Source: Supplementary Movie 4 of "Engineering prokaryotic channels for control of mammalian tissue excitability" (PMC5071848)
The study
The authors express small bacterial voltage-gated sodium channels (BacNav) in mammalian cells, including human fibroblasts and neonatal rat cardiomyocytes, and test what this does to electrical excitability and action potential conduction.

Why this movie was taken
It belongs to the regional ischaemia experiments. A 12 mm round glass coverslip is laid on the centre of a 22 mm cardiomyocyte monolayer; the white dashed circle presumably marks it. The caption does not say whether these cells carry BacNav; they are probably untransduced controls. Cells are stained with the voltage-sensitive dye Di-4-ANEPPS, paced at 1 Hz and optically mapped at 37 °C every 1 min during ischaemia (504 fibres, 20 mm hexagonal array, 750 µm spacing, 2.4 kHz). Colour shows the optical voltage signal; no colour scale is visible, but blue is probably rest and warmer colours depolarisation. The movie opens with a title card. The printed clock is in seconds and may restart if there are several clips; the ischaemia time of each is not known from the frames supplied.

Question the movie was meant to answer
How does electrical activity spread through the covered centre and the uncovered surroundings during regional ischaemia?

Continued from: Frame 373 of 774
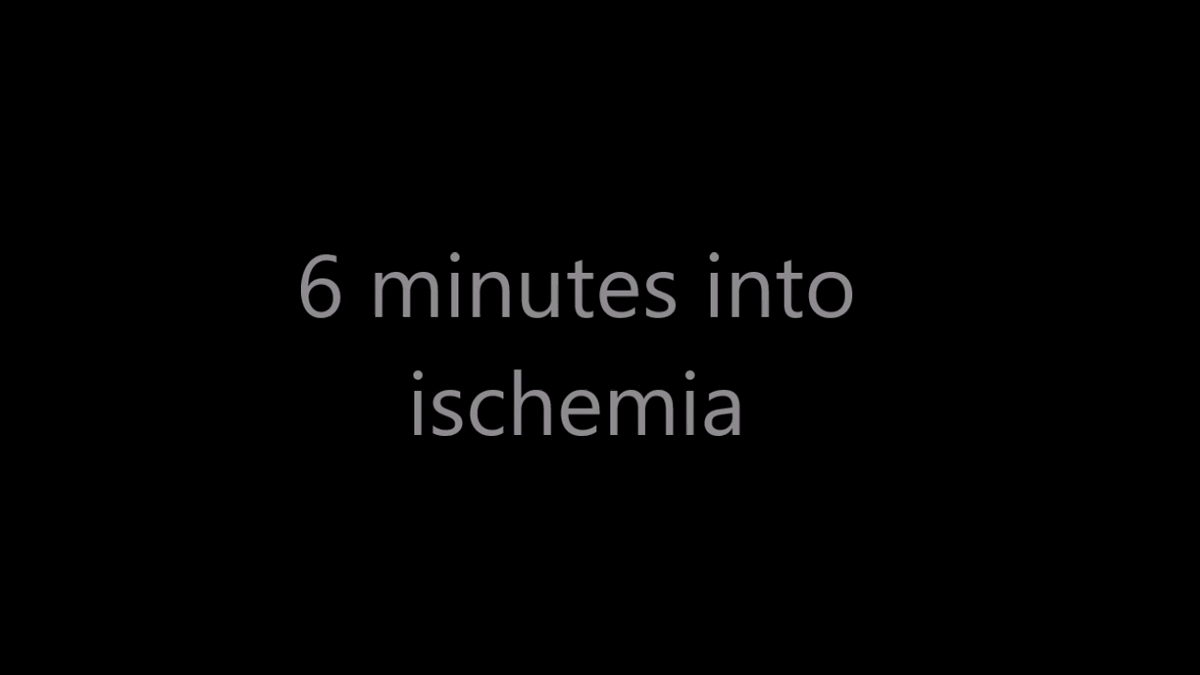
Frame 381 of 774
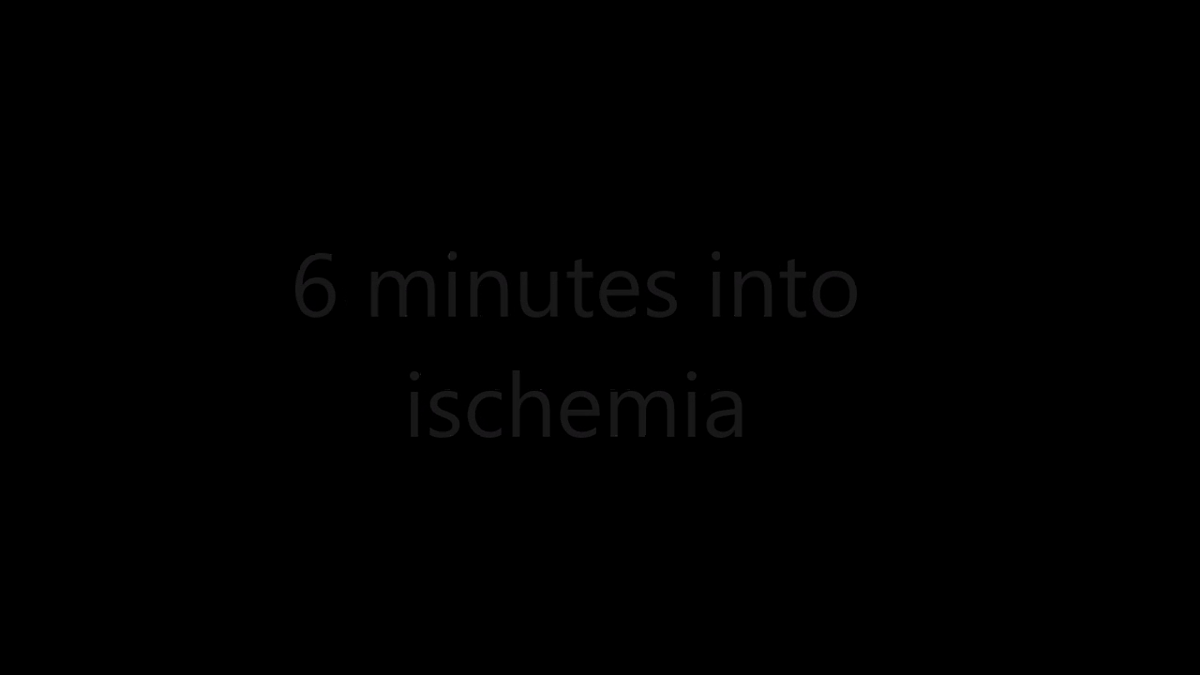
The cardiomyocyte monolayer has still not been shown at six minutes of ischaemia. The title has almost faded out and no voltage signal from covered or uncovered cells has appeared behind it, so how the cells under the coverslip now conduct and repolarise remains unknown. The fading belongs to the card and says nothing about loss of excitability. The predictions of a front lagging under the glass, early repolarisation there, or a stall at the exit border all remain untested.

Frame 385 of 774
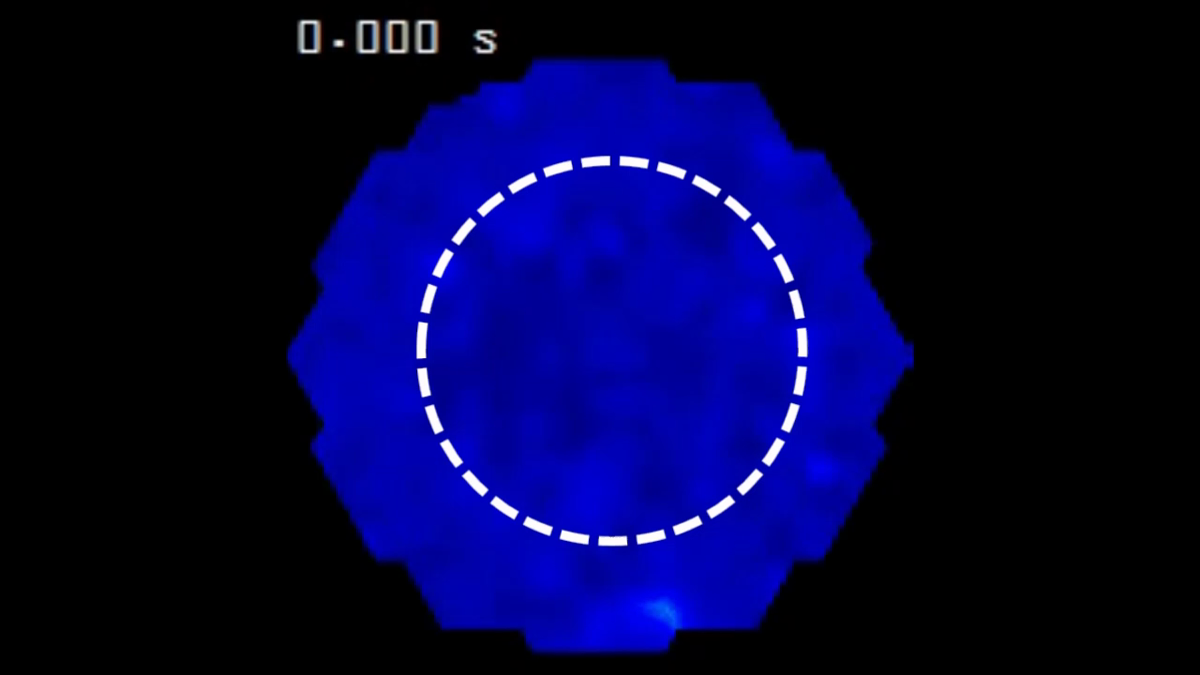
The cardiomyocyte sheet is again at rest between beats at six minutes of ischaemia, with only a faint mark in the uncovered rim where the next beat may start. The Di-4-ANEPPS signal is low throughout except in a small, weakly raised patch about 2 mm outside the coverslip. It lies close to the baseline source, so it may mark the stimulus site, but one frame cannot show whether these cells are approaching threshold or simply give a steady local signal.

The low signal under the glass shows that covered cells are not firing on their own or stuck in a plateau. It does not show that their resting potential is normal: potassium build-up could have depolarised them steadily by several millivolts, and a relative dye signal would miss this. The faint mottling is probably noise.

The clock starts at 0.000 s here, and its relation to the stimulus is unknown, so entry time alone will say little. At the baseline speed the front should take about 55 ms to cross the 12 mm under the glass; a longer crossing would indicate slowing among the covered cells.

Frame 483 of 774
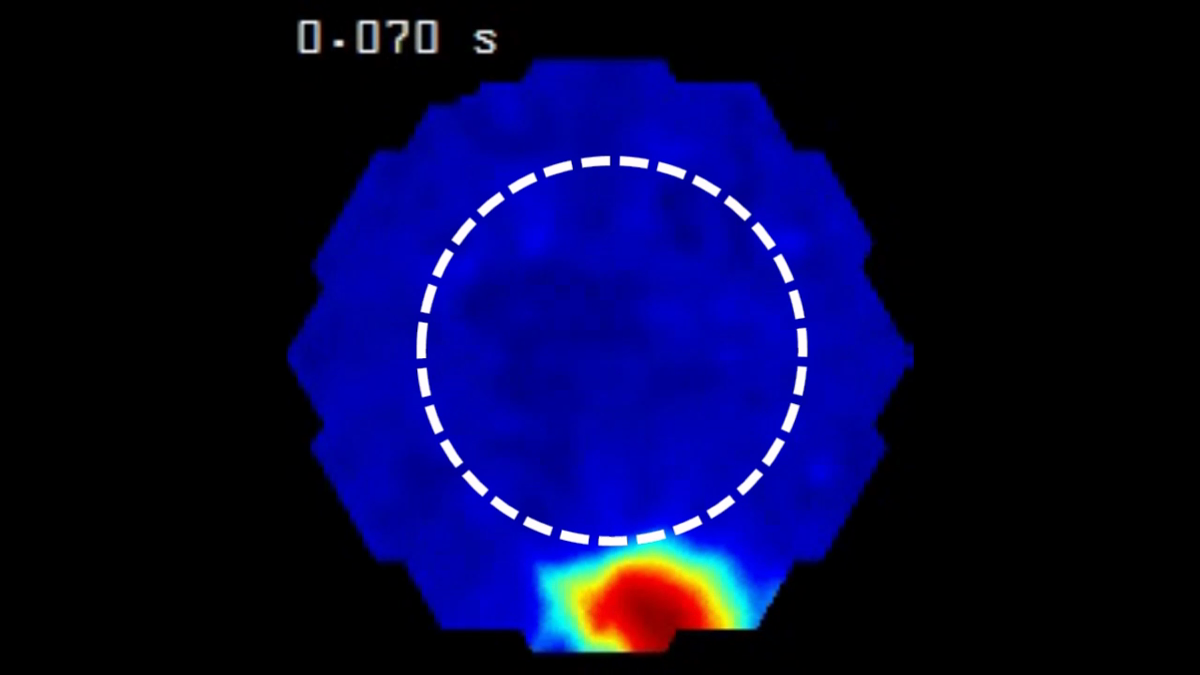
Six minutes of ischaemia has slowed the covered cells and shortened their action potentials without blocking them. The source patch stays level to 0.045 s and rises from 0.053 s, so it was a steady local signal when first seen; the front enters the cover near 0.075 s. By 0.127 s it advances about 8 mm under the glass, roughly 15 cm/s, while the rim keeps about 22 cm/s and runs ahead on both flanks, bending the arc backward. This regional difference argues against dish-wide rundown. Depolarised, partly inactivated sodium channels are a probable cause; lost coupling could contribute, since five minutes without oxygen and glucose halved connexin43 conductance in transfected cell pairs (PMC3607587).

Covered cells near the entry begin to recover by 0.127 s, before the earlier-firing source-side rim; by 0.192 s much of the circle is near rest while the flanking rim remains partly depolarised. At half height the covered action potential now lasts about 64 ms, against 85 ms at baseline, whereas the rim's, about 89 ms, has not shortened. ATP-sensitive potassium current probably shortens the plateau, though reduced calcium current could too.

The far rim fires and is still recovering at 0.258 s, but flank waves may have excited it. The clock then restarts, probably replaying this beat, with the front again at the border.

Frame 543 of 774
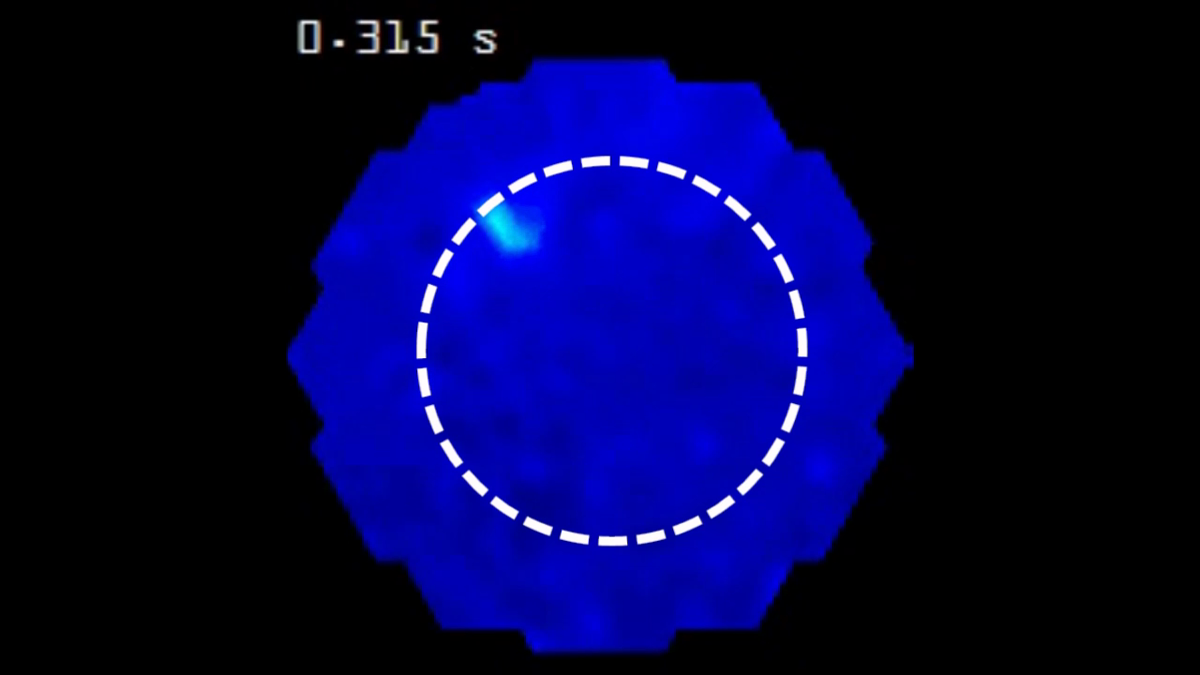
After six minutes of ischaemia, the covered cells still conduct but repolarise early, and the sheet returns to quiet without re-entry. This is the same beat replayed, so it is not independent confirmation. The front covers about 6 mm under the glass in each 41 ms, roughly 15 cm/s, but only about 10 cm/s on its last stretch, so slowing extends across the covered region and is worst toward the exit. At 0.152 s the flank waves have curled past the exit border, leaving a narrow unexcited wedge that reaches from the far rim back about 1 mm under the cover. They therefore probably excite much of the far rim and mask how strongly the covered cells can drive it.

Early recovery is strongest in mid-cover, where action potentials last about 58 ms at half height, against 75 ms near the exit. Early-activated covered cells near rest at 0.192 s adjoin rim cells that are still partly depolarised. Gap-junction current across that voltage step could re-excite recovered cells, but no new wave appears. At one spot about 1 mm inside the border, the signal falls to a third by 0.258 s, climbs past half at 0.274 s, then fades without spreading. The same spot was raised before the front arrived at 0.111 s and the cells around it keep recovering, so weak local dye signal is likelier than an afterdepolarisation.

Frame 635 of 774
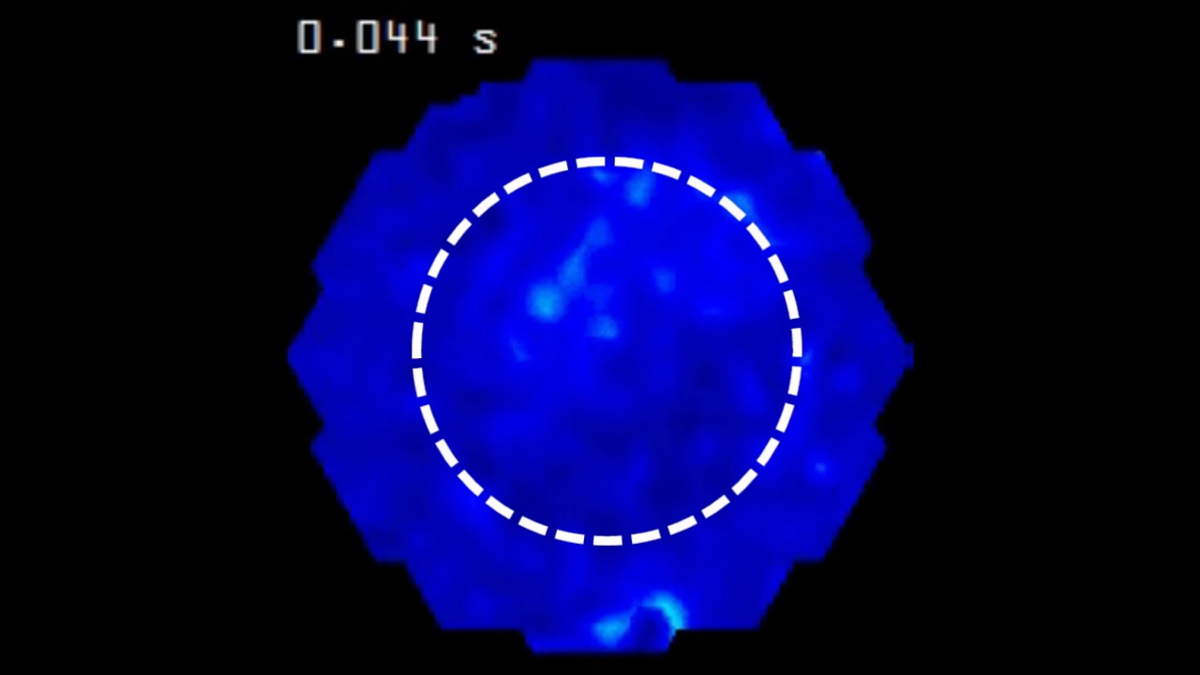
The cardiomyocytes have now had eleven minutes of restricted exchange, according to the new card, and the sheet is between beats as the recording opens. A paced beat is probably starting: about 2 mm outside the coverslip, near the earlier source site, the Di-4-ANEPPS signal is raised around a small unexcited notch. Outward spread is still needed to confirm capture.

Unlike the near-uniform rest before, several covered cell groups, mostly in the half away from the source, have a slightly raised signal. Each spot is about one or two fibres wide with no joining front, so coordinated ectopic firing looks unlikely. Covered cells' action potentials have probably shrunk, from inactivated sodium channels and ATP-sensitive potassium current, so noise is a larger share of their scaled signal. Slow recovery from a previous beat is possible.

The five minutes since the last recording are skipped. If conduction now fails under the glass, waves should run around the rim and meet beyond it; if it only slows further, the arc should bend more deeply than at six minutes.

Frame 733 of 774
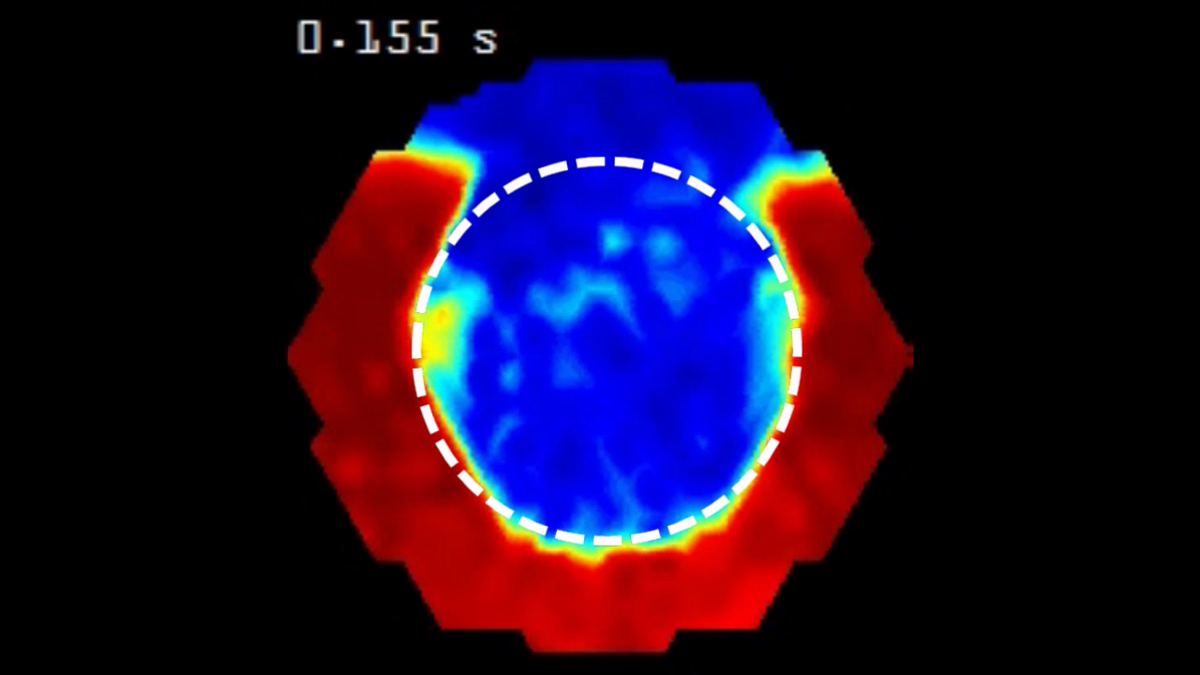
By eleven minutes the covered cells no longer carry the wave: conduction is blocked around the coverslip border, beyond the slowing seen at six minutes. The rim instead conducts as two arms at roughly 23 cm/s, close to baseline, which nearly meet beyond the circle at 0.179 s. The sheet is near rest by 0.310 s, so this beat produces no re-entry. The clock then restarts, with 0.155 s belonging to a replay.

Besides the rim wave, the signal rises in side bands about 1–2 mm inside the cover. On the stronger side the response moves inward while dying out, from about 0.6 of full scale 0.8 mm inside at 0.155 s to 0.3 at 1.8 mm by 0.171 s. Both bands then decline while the rim beside them stays almost fully depolarised, and are gone by 0.212 s. The source-side border, next to equally depolarised rim, shows much less. Purely passive gap-junction spread should follow the rim at every border, so these are probably brief, failing responses of partly excitable cells that are still coupled to the rim.

Sodium-channel inactivation and ATP-sensitive potassium current could prevent full firing, with uncoupling perhaps contributing deeper in. In another coverslip model, blocking those potassium channels did not prevent inexcitability (PMC9852550), so they may not be essential. Fainter central patches form no advancing front and may be noise.

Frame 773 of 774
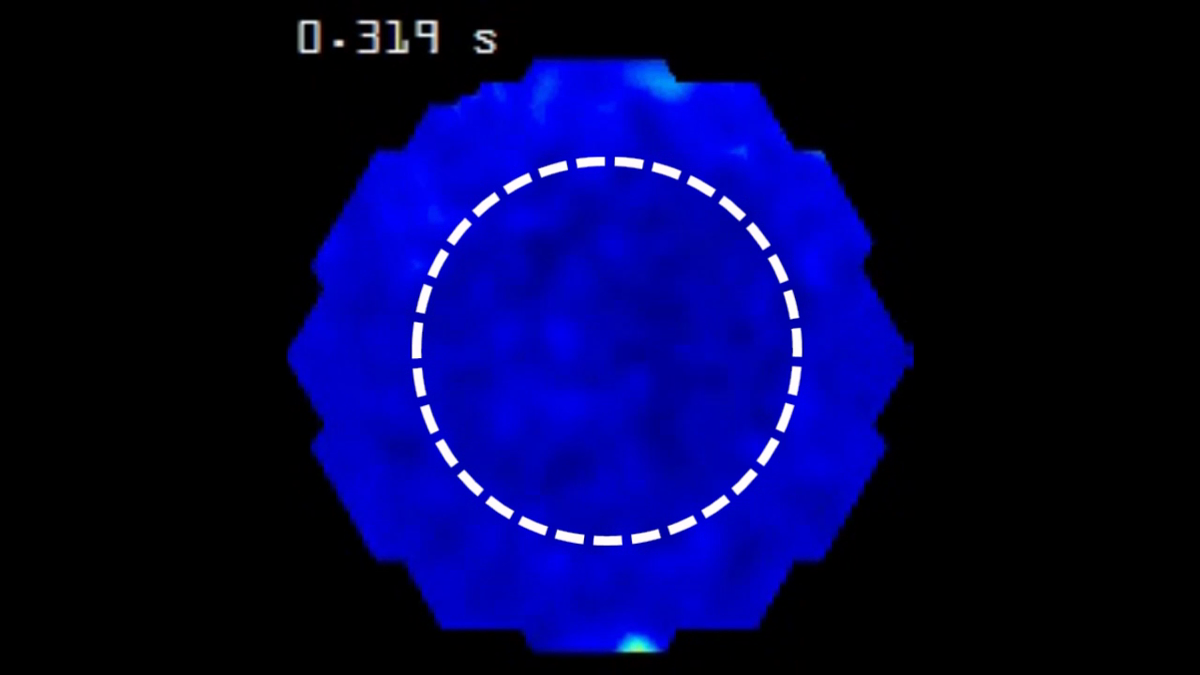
The covered cells carry no wave from any side, while the rim completes its beat around them. By 0.188 s the two rim arms have merged, and the far rim's depolarisation ends about 0.5 mm outside the circle, so the block also holds against entry from the far side. Re-entry probably fails here because the arms extinguish each other and no one-way path lets a wave return.

The rim then recovers from the source side toward the far side, with the far rim partly recovered by 0.269 s and nearly at rest by 0.319 s. Potassium current is still restoring these cells in activation order, and their action potentials last about 96 ms at half height, no shorter than at earlier times. The uncovered cells therefore show no comparable injury. A small bright spot at the source edge persists without spreading, so noise is likelier than a new beat.

One side band persists weakly to 0.200 s and is gone by 0.212 s, when the rim beside it is still more than half depolarised. It thus ends before the rim recovers, which again fits a short-lived local response better than passive spread alone. The sequence across the movie is conduction, slowing with early recovery, then block, though sodium-channel inactivation and uncoupling remain unseparated.

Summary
Gap junctions join neonatal rat cardiomyocytes into one excitable sheet: sodium current in firing cells brings their neighbours to threshold, and potassium current later restores rest. At 0 minutes a paced beat starts in the uncovered rim (by 0.097 s), crosses the covered cells as one smooth arc at about 22 cm/s (0.118–0.159 s), and is nearly gone by 0.294 s.

At 6 minutes the wave enters the cover near 0.075 s. The covered cells still conduct, but at about 15 cm/s, while the rim keeps about 22 cm/s. Their action potentials shorten from about 85 to 64 ms at half height, so much of the circle is near rest by 0.192 s. At 11 minutes the wave no longer crosses. Two rim arms pass around the covered cells, merge by 0.188 s and are almost at rest by 0.319 s. The rim's action potentials never shorten (about 83, 89 and 96 ms at the three times).

Depolarised, inactivated sodium channels and ATP-sensitive potassium current probably explain this, perhaps with uncoupling; voltage maps alone cannot separate them. In another coverslip model, blocking those potassium channels did not prevent inexcitability (PMC9852550).

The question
The movie answers this clearly for the pattern of spread, but only partly for its timing and cause. Activity first crosses the covered centre and rim alike (frames 181–293). It then lags and recovers early under the cover while the rim leads on both flanks (frames 385–543). Finally, it fails near the cover's border and travels only around the rim (frames 635–773). The rim's near-constant speed makes dish-wide rundown unlikely. No re-entry appears in the beats shown. Block sets in at some point between 6 and 11 minutes, which are not shown, and each clip plays one beat twice, so variability cannot be judged. BacNav's effect is not tested here.

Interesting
1. *Border bands.* During block, a response enters 1–2 mm under the cover's sides, shrinks as it moves inward, and ends before the neighbouring rim recovers; the source-side border shows little of it. I am fairly confident this is more than passive current spread. Bath exchange may keep these cells partly excitable, or the glass may sit unevenly. Microelectrode recordings at the border, with and without a sodium-channel blocker, would test for an active response.

2. *Recovered cells beside depolarised rim.* At six minutes this voltage step produces no new wave. Current across the border may be too weak, or the covered cells may still be refractory. I am fairly confident of the step, not of the reason. Premature stimuli just inside the border would measure refractoriness and re-entry risk.

3. *Baseline recovery compressed in time.* Late-firing cells have shorter action potentials (about 78 ms in the far rim against 90 ms near the source), perhaps because recovering neighbours pull them down through gap junctions. Confidence is moderate, from one beat. Pacing from the opposite edge should reverse the gradient if activation order sets it; a fixed gradient would suggest regional cell differences.

